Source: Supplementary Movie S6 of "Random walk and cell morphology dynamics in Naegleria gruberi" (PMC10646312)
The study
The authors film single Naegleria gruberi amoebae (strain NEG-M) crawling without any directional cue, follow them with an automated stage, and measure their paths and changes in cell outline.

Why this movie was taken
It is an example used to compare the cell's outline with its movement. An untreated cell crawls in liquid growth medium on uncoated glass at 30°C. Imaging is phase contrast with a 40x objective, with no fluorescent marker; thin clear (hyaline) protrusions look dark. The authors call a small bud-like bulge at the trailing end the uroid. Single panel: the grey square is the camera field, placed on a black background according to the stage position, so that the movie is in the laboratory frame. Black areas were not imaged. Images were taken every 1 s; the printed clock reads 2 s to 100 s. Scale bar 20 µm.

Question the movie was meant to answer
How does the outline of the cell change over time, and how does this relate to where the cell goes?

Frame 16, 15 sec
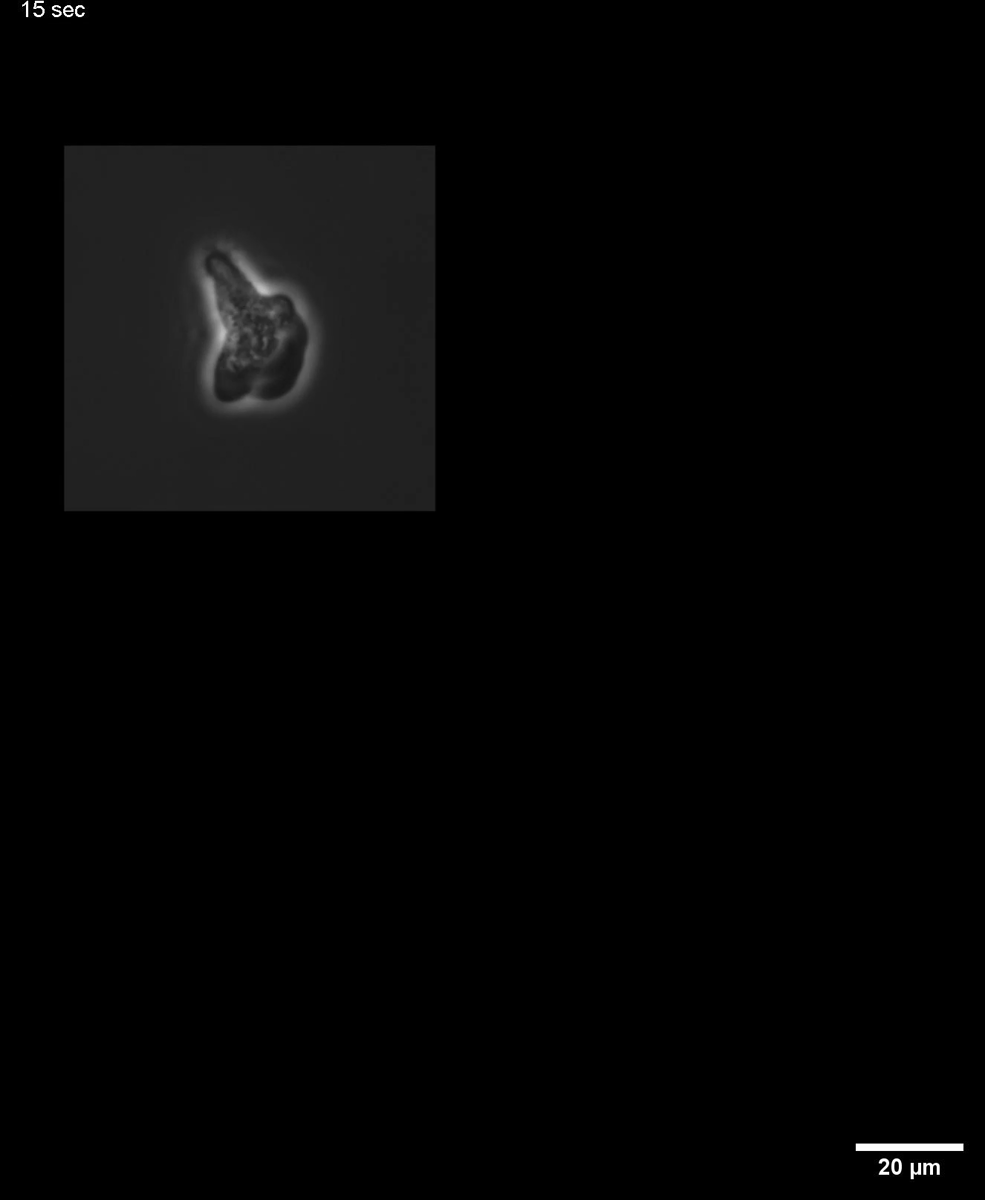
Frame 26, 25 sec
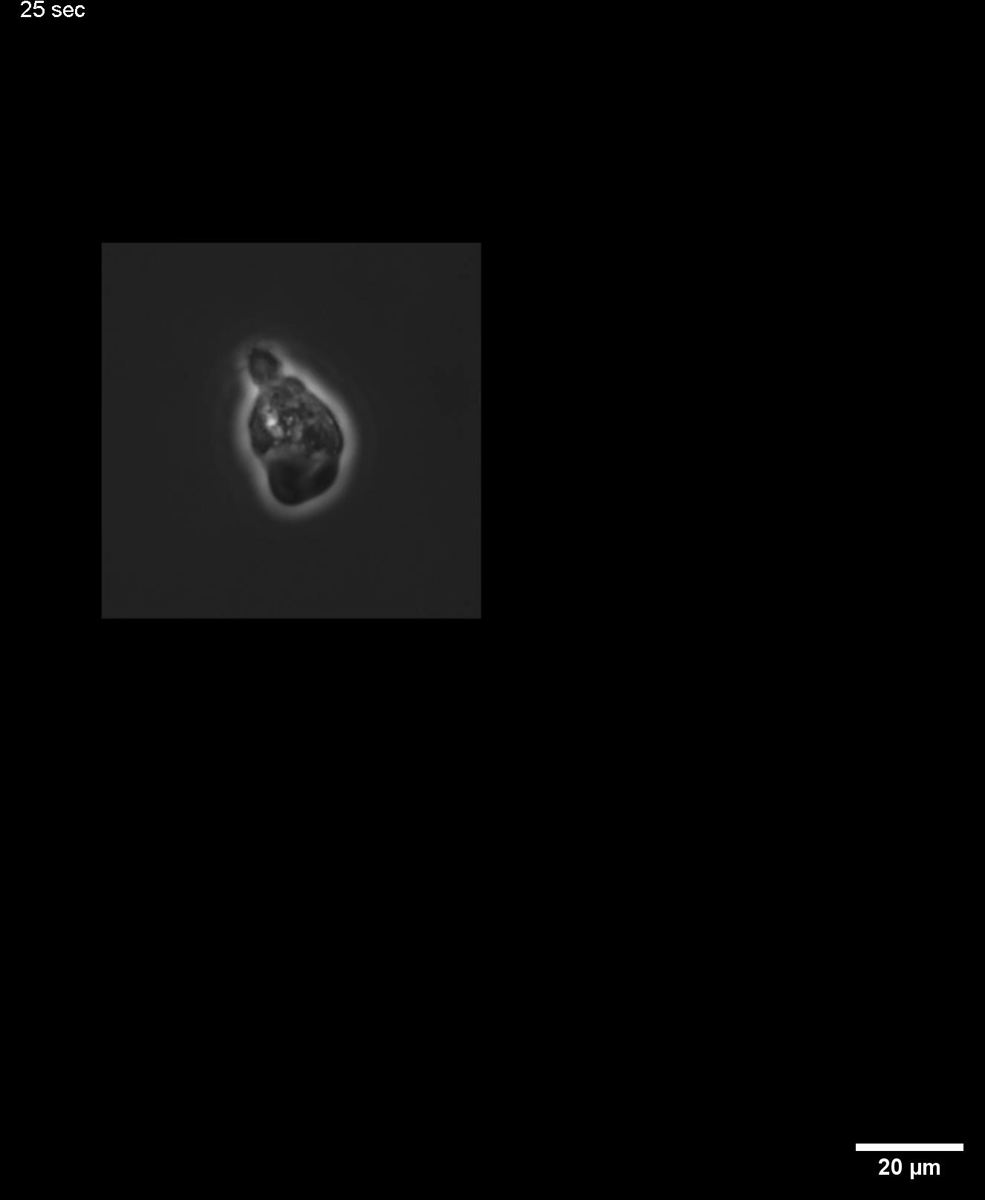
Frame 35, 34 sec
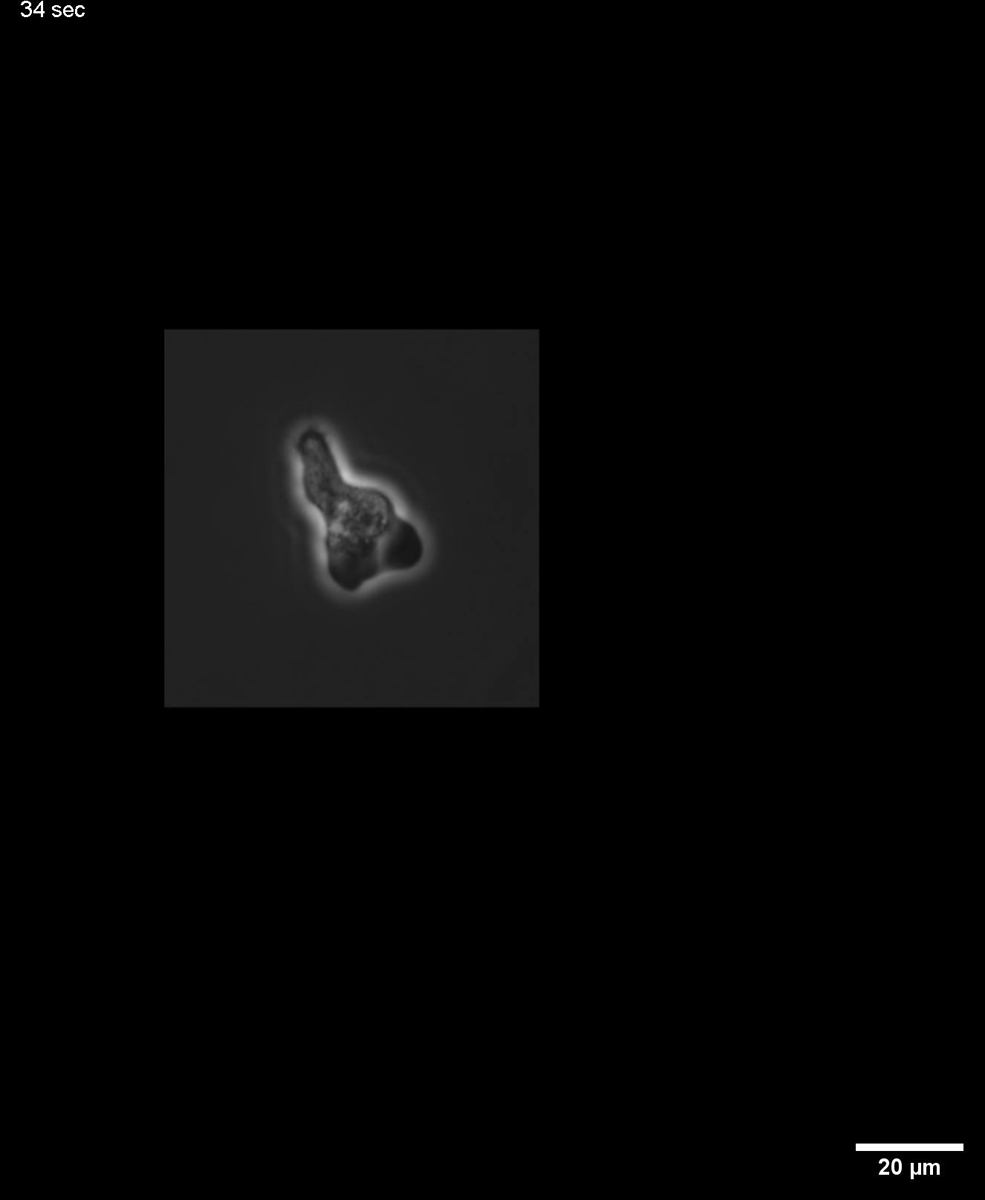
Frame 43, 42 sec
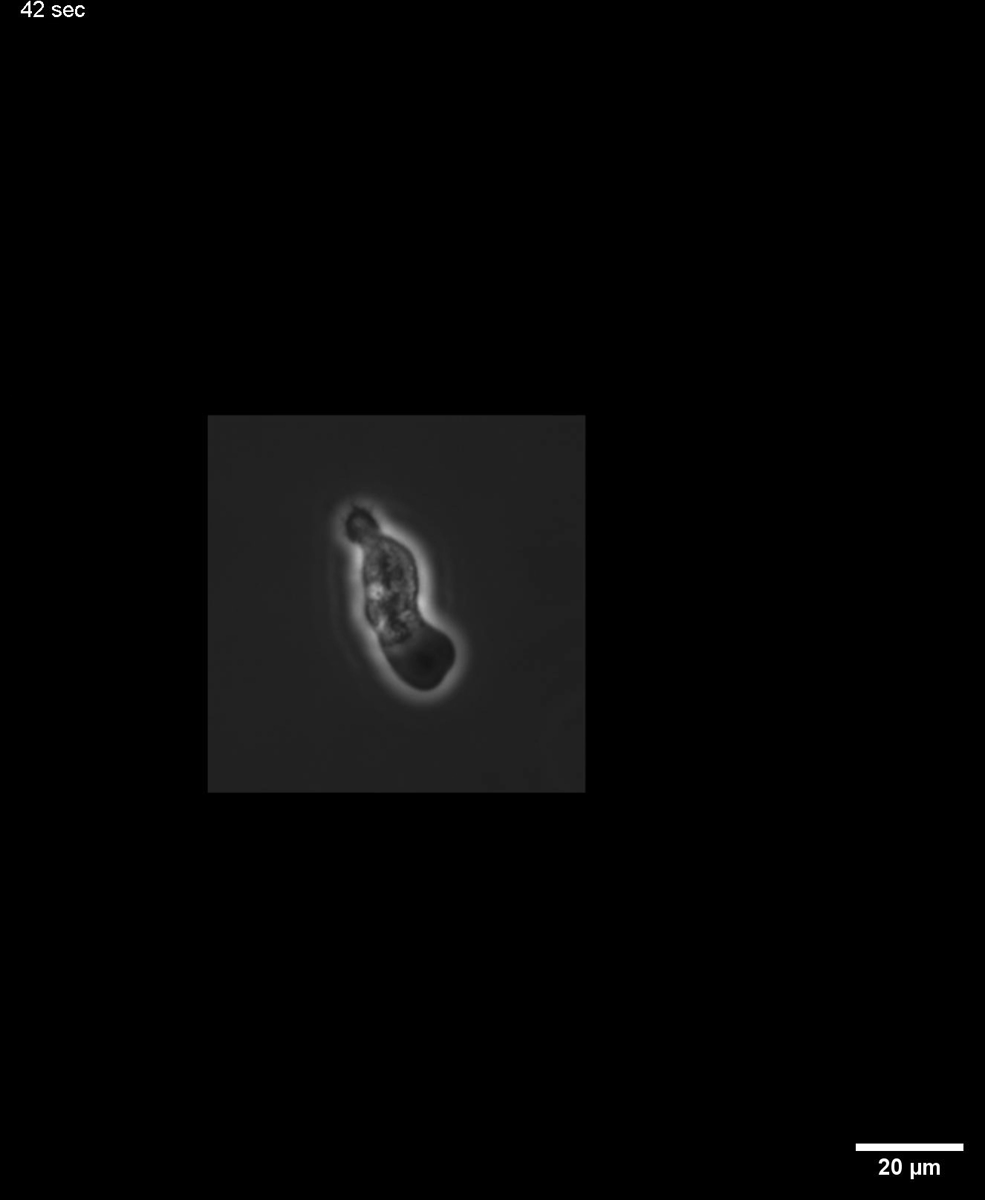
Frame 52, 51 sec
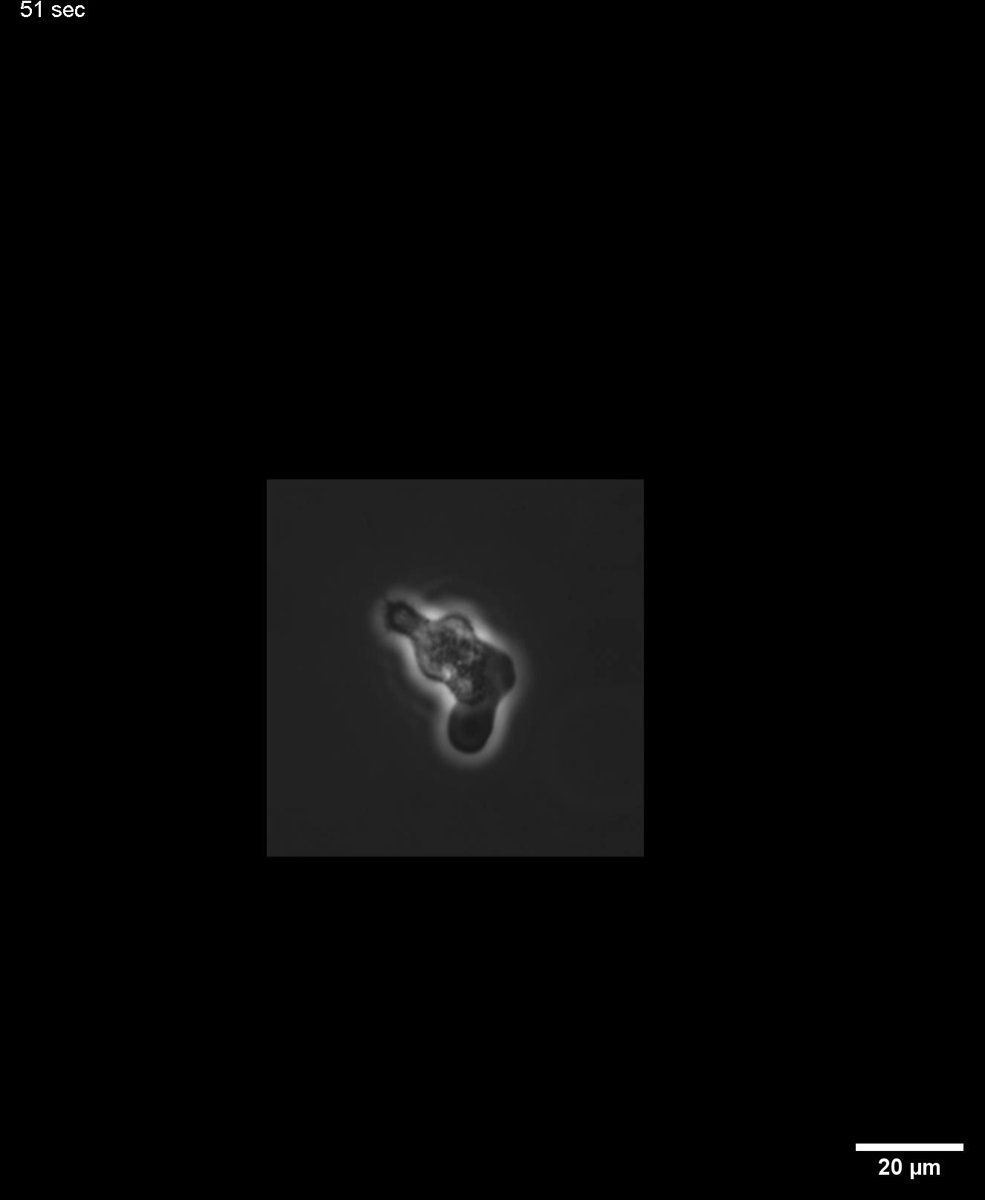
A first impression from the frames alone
Large sideways pseudopods arise almost always on the same flank. Frames: prominent side lobes project from the same flank in frames 11, 17, 22, 28, 34, 45-47, 53-56, 67-70, 89-95 and 101. The opposite flank is mostly smooth, especially in frames 42-84. Fronts on that side are mainly old noses near the tip, as in frames 33, 51 and 59, and the swing at frame 84. The slow turn to frame 77 goes toward the lobed flank. The notes call the lobes alternating and trace the curve to small leftovers, so they do not single out this asymmetry. Inference: the cortex may keep a left-right memory (one flank weaker, or the other more contractile or adherent) or a handedness, with the nose returning the cell to course after each one-sided lobe. Chance, a fixed external direction (flow, light, tilt) or a fixed internal arrangement in this cell could look the same. The frames cannot separate handedness from a laboratory-fixed bias because the heading changes by less than 90 degrees.

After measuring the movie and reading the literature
Crawling amoeba's side lobes form on both flanks
In this one crawling Naegleria cell, bulges form at the front and pass back along both sides; strongly sideways pushes were more frequent or larger on the cell's left (9 of 15 episodes), which is too few to show a real side preference.

The tests that would settle a side memory (lobe side in many persistent cells over several turns, a rotated chamber, calibrated image handedness) cannot be run on these files. What follows concerns one cell, with four usable others for comparison.

The first reader saw side lobes almost always on one flank, and proposed a left-right memory or handedness. I segmented the cell in all 101 frames and followed its outline from the uroid down both sides.

There is no quiet flank. Convex waves start near the front and drift back to the uroid on both sides, 12 on the cell's left (image right) and 13 on its right at a threshold of 0.15 rad/µm. Newly covered area is 49% left. The supposedly smooth flank carries tracked lobes at frames 8-17, 29-37, 57-66, 75-79 and 82-86 (visible). The paper's Fig. 5E, the kymograph of this cell, shows the same two-sided pattern.

Several measurements lean left, against my reading. Stronger ridges are left in 12 of 17 cases (p=0.14), and mirrored scoring gave left in 14 of 23 decided frames (p=0.40). New area at steep angles is 156 to 24 µm² left in frames 2-81; over the whole movie the left share is 0.59 to 0.84 by axis, and two of four intervals exclude one half. The halo outline gives 0.56, interval 0.51-0.62, above one half in every quarter. Yet only 9 of 15 lateral episodes are left, area-weighted p=0.21, and the last 20 frames favour either side or neither, depending on the axis. The cell also turns toward the lobed flank in frames 44-82, so lobes and turn are not independent evidence.

A left preference repeats in none of four usable movies: 0.38, 0.46, 0.54 and 0.50 in Videos 1, 3, 5 and 2; Video 4 could not be segmented. Video 1 leans significantly to the other side. That argues against a shared handedness but is compatible with temporary preferences in single cells. The authors report no apparent left-right asymmetry in sideways acceleration.

I favour ordinary front splitting on both flanks, with a run of larger left lobes during one gentle turn; that this run is chance is inferred. In Dictyostelium, split pseudopods alternate sides about three to one. I found no one-flank rule in the papers searched. Figs 1-4 and 6-8 were not viewed as images.

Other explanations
1. Temporary flank bias within a cell (one side softer or more active). For: the measurements 'against' in the best explanation; the turn goes toward that flank; Video1 shows a skew to its other side, 0.38 (0.29-0.45), with a net clockwise turn of 29°. Against: few episodes (9 of 15); lobe side and turn are not independent, because a turn itself places lateral area on that side; 3 of 5 usable movies have CIs including one half. Mechanism untested. About 18%.
2. Fixed handedness of the species. Against: left shares of 0.38-0.56 over five usable movies, with two significant skews in opposite directions; the paper reports mean orthogonal acceleration near zero. Image handedness is uncalibrated. About 2%.
3. Fixed laboratory direction (flow, light, tilt). Not testable within this movie: the heading changes too little. Velocity distributions in x and y look centred on zero (Supplementary Fig. S2), but they pool cells. About 3%.
4. Choice of axis or outline. It moves the lateral share between 0.56 and 0.84 and sets the sign of the last 20 frames, but the visible lobes are real. It adds uncertainty rather than explaining the whole bias. About 2% as sole cause.

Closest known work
PMC10646312 (source, opened): same cell, waves on both flanks plotted, no population left-right asymmetry; lobe size by flank not scored in what I read.
PMC2668753 (opened in passages) is the nearest other paper: Dictyostelium split pseudopods alternate sides about 3 times more often than they repeat a side; de novo pseudopods have no side bias. Different organism, no one-flank runs in the passages read.
PMC13598255 (opened in passages): N. gruberi, directional memory suggested in 3D matrices; no left-right result in the passages read.
PMC3310873 and PMC2920832 (search summaries only): models of cortical memory and of the zig-zag walk.
Left as new: only an unproven unequal lobe size or angle between the flanks of one cell.

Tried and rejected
Two earlier segmentations: one filled concavities, one cut into the cell; replaced by a halo-edge path that follows the outline in the frames checked. Reach and area on either side of the axis: balanced overall, sign by part depends on axis. The finer outline failed in the other movies, so a halo outline was used for all. It detects a skew in Video1, so it is not blind, but for the main movie it gives 0.56 where the finer outline gives 0.59-0.84. Frame scoring was mirrored and shuffled, but I had already seen the movie, so it was not fully blind. Curvature components can merge neighbouring lobes and ridge tracks can split one lobe, so these counts are approximate. Not run: many cells over several turns, rotated chamber, calibrated image handedness; none is possible with these files.

